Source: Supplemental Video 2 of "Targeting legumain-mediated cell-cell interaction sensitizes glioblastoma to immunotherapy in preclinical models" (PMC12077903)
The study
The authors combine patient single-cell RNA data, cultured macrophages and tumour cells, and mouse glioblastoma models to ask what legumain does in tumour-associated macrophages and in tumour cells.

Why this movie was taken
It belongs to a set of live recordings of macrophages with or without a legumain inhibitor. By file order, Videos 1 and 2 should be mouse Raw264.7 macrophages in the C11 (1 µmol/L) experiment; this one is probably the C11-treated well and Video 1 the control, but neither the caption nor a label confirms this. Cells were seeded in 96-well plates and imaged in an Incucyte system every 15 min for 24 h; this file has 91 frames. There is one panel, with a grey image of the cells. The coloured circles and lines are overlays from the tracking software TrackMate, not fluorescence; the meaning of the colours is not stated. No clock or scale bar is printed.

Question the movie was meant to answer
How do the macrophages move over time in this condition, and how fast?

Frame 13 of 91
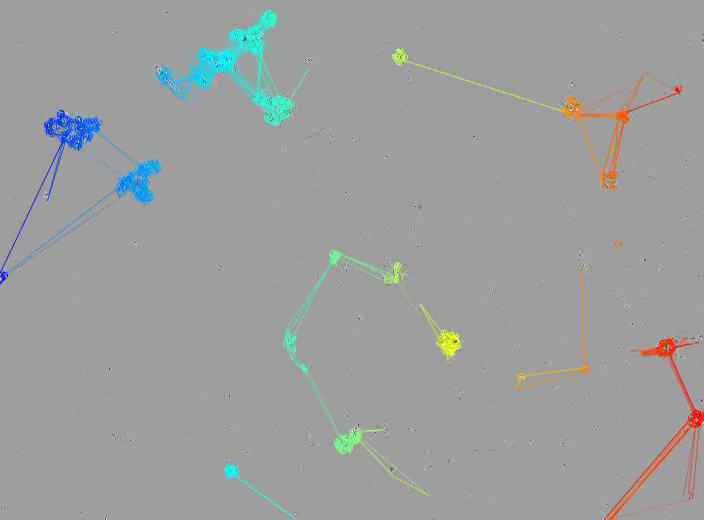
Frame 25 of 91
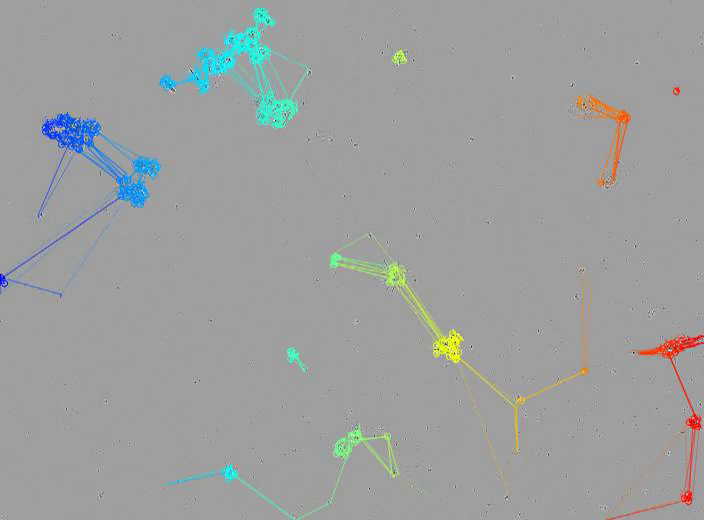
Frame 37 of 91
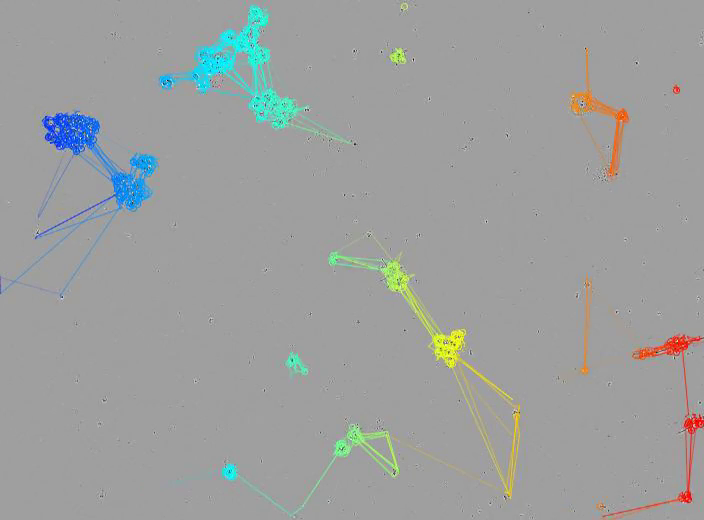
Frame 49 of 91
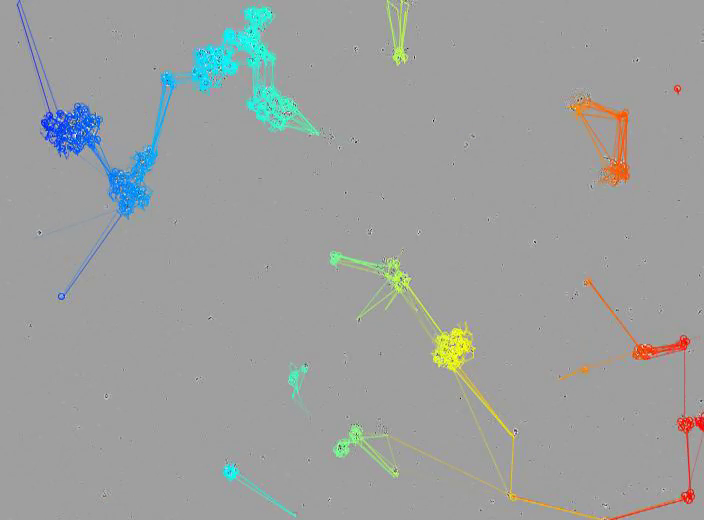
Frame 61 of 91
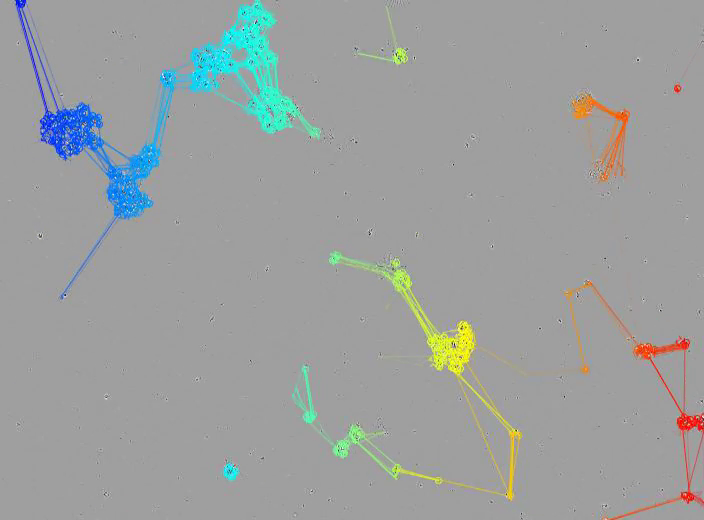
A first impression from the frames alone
A small cell may crawl slowly and steadily toward the lower chain for most of the recording. Seen: one faint knot shifts step by step toward the bottom of the field, slowly to about frame 42 and more clearly from frames 44 to 62. Around frames 80 to 88 a detection lines up at the end of the lower chain. The path is gradual and mostly one-way, unlike the straight links that jump between objects. Inference: this may be the longest real migration in the file, several detection widths over many hours, and it may end in contact with other cells. The notes describe only the last short slide. Known: macrophages can follow soluble cues from other cells, but chance would also give one such path. Identity across the late frames is uncertain.

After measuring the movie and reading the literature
One macrophage-sized object truly crosses the field
One small object, probably a macrophage, really moves across the dish over many hours in bursts separated by pauses and seems to stop beside a small group of cells, but one such path cannot show that it was drawn there.

What cannot be tested comes first: there are no frames without overlay, so whether this object is a spread, self-propelled cell cannot be seen, and no measurement here addresses a soluble cue directly.

The first reader suspected that one faint detection really crawls, rather than jumping between objects as many long links here do. That holds for 1 object in 1 movie. In enlarged frames and a kymograph it makes a diagonal band beside a flat one, the flat one being a fixed speck about 15 px away. The speck shifts 1.7 px in total, so drift is excluded. A tracker not told of the object ranks its f10-57 leg first of 23 long tracks in displacement (54 px, median 4 px) and first of 20 in straightness. This leg is firm.

The rest is less sure. At f57-59 it reaches a place where a small unringed speck had been visible for hours; an intermediate position at f58 and the emptied old position support one moving object. The last slide, f76-84, is visible by eye, but detection without waypoints is weak or confused in f73-81. If it is one object throughout, the net distance is about 133 px.

Two parts of the description need correcting. Movement is not steady: it comes in bursts (f10-20, f42-60, f76-84) between long near-stops, one of about four hours. And it ends about 20 px from a chain member's centre; contact is not shown.

Was it drawn there? The direction points within about 10 degrees of the chain overall, but the target was chosen afterwards. Random headings of the same length end within 20 px of some group in 21-35% of cases. Of four straight movers in the four wells, three point roughly toward and one away from the nearest group: too few to decide. A disappearing speck on its route is also uninformative, since 23 of 98 vanish elsewhere.

Videos 1 and 4 show whole loose clumps gliding much faster, so passive rolling remains possible; long pauses and slow pace fit crawling better (inference).

The paper plots only pooled median speed for this experiment (Supplemental Fig 1G) and describes no single path in the passages read. Random 2D crawling of macrophages is known (PMC3653827). This is a real but ordinary event, useful mainly as a rare true displacement in a movie where most tracked objects barely move.

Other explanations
(a) Loosely attached cell or debris rolled by slow convection, about 0.18. For: clumps glide in Videos 1 and 4. Against: those move roughly 10 px/frame by eye, this one 1.6 on average with long pauses, and fixed specks nearby stay. Not excluded without raw frames.
(b) Identity switch: the f9-57 crawl is real but later detections are the speck at (309,420) or another cell, about 0.17. For: speck already there and unringed; detections weak in f73-81. Against: intermediate at f58, strong ring from f58, old position empties. The 54 px leg stands either way.
(c) Attraction to the lower chain, about 0.04. For: overall angle 10 degrees, under 24 degrees in each leg before f76. Against: one path, target chosen afterwards. For random headings of the same length from the same start, the end point falls within 20 px of some group in 21% of headings with the f21 layout and 35% with the f84 layout (the late layout may include the mover's own end position, which would raise the second value).
(d) Stage drift or wholly false linking, below 0.02: excluded by fixed neighbours.

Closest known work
Nearest opened: PMC3653827 (passages), time-lapse random migration of mouse bone-marrow macrophages with speed and net translocation. Same: isolated macrophages crawling in 2D, including rounded cells on a poor substrate. Differs: primary cells, manual tracking, no legumain inhibitor. Left as new: only this one instance in a Raw264.7 culture.
PMC13061319 (passages): mouse macrophages migrate randomly without C5a and directionally when they deplete it; about 1.1-1.25 um/min in imposed-gradient tests. Relevant to the cue reading; no attraction to a resident cell group in the passages read.
PMC3774673 (passages): RAW264.7 responses to chemoattractants and salt, with protrusion velocity; no long unstimulated trajectories in the passages read.
PMC10110959 (abstract only): dendritic cells switch between slow and fast migratory modes.

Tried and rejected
Whole-field phase correlation was unstable, apparently because the overlay dominates; fixed specks were used instead. A first ring tracker lagged and was captured by lines and the fixed speck (path discarded). Pick-up of the fixed speck at (309,420): its texture falls from about 7-9 to 1.7 grey levels after the visit, but 23 of 98 fixed specks elsewhere also vanish, so not supported. Turning-angle persistence discarded as smoothing-driven. The random-heading test went against attraction; waypoint-free detection failed to give a clean link for f73-81.

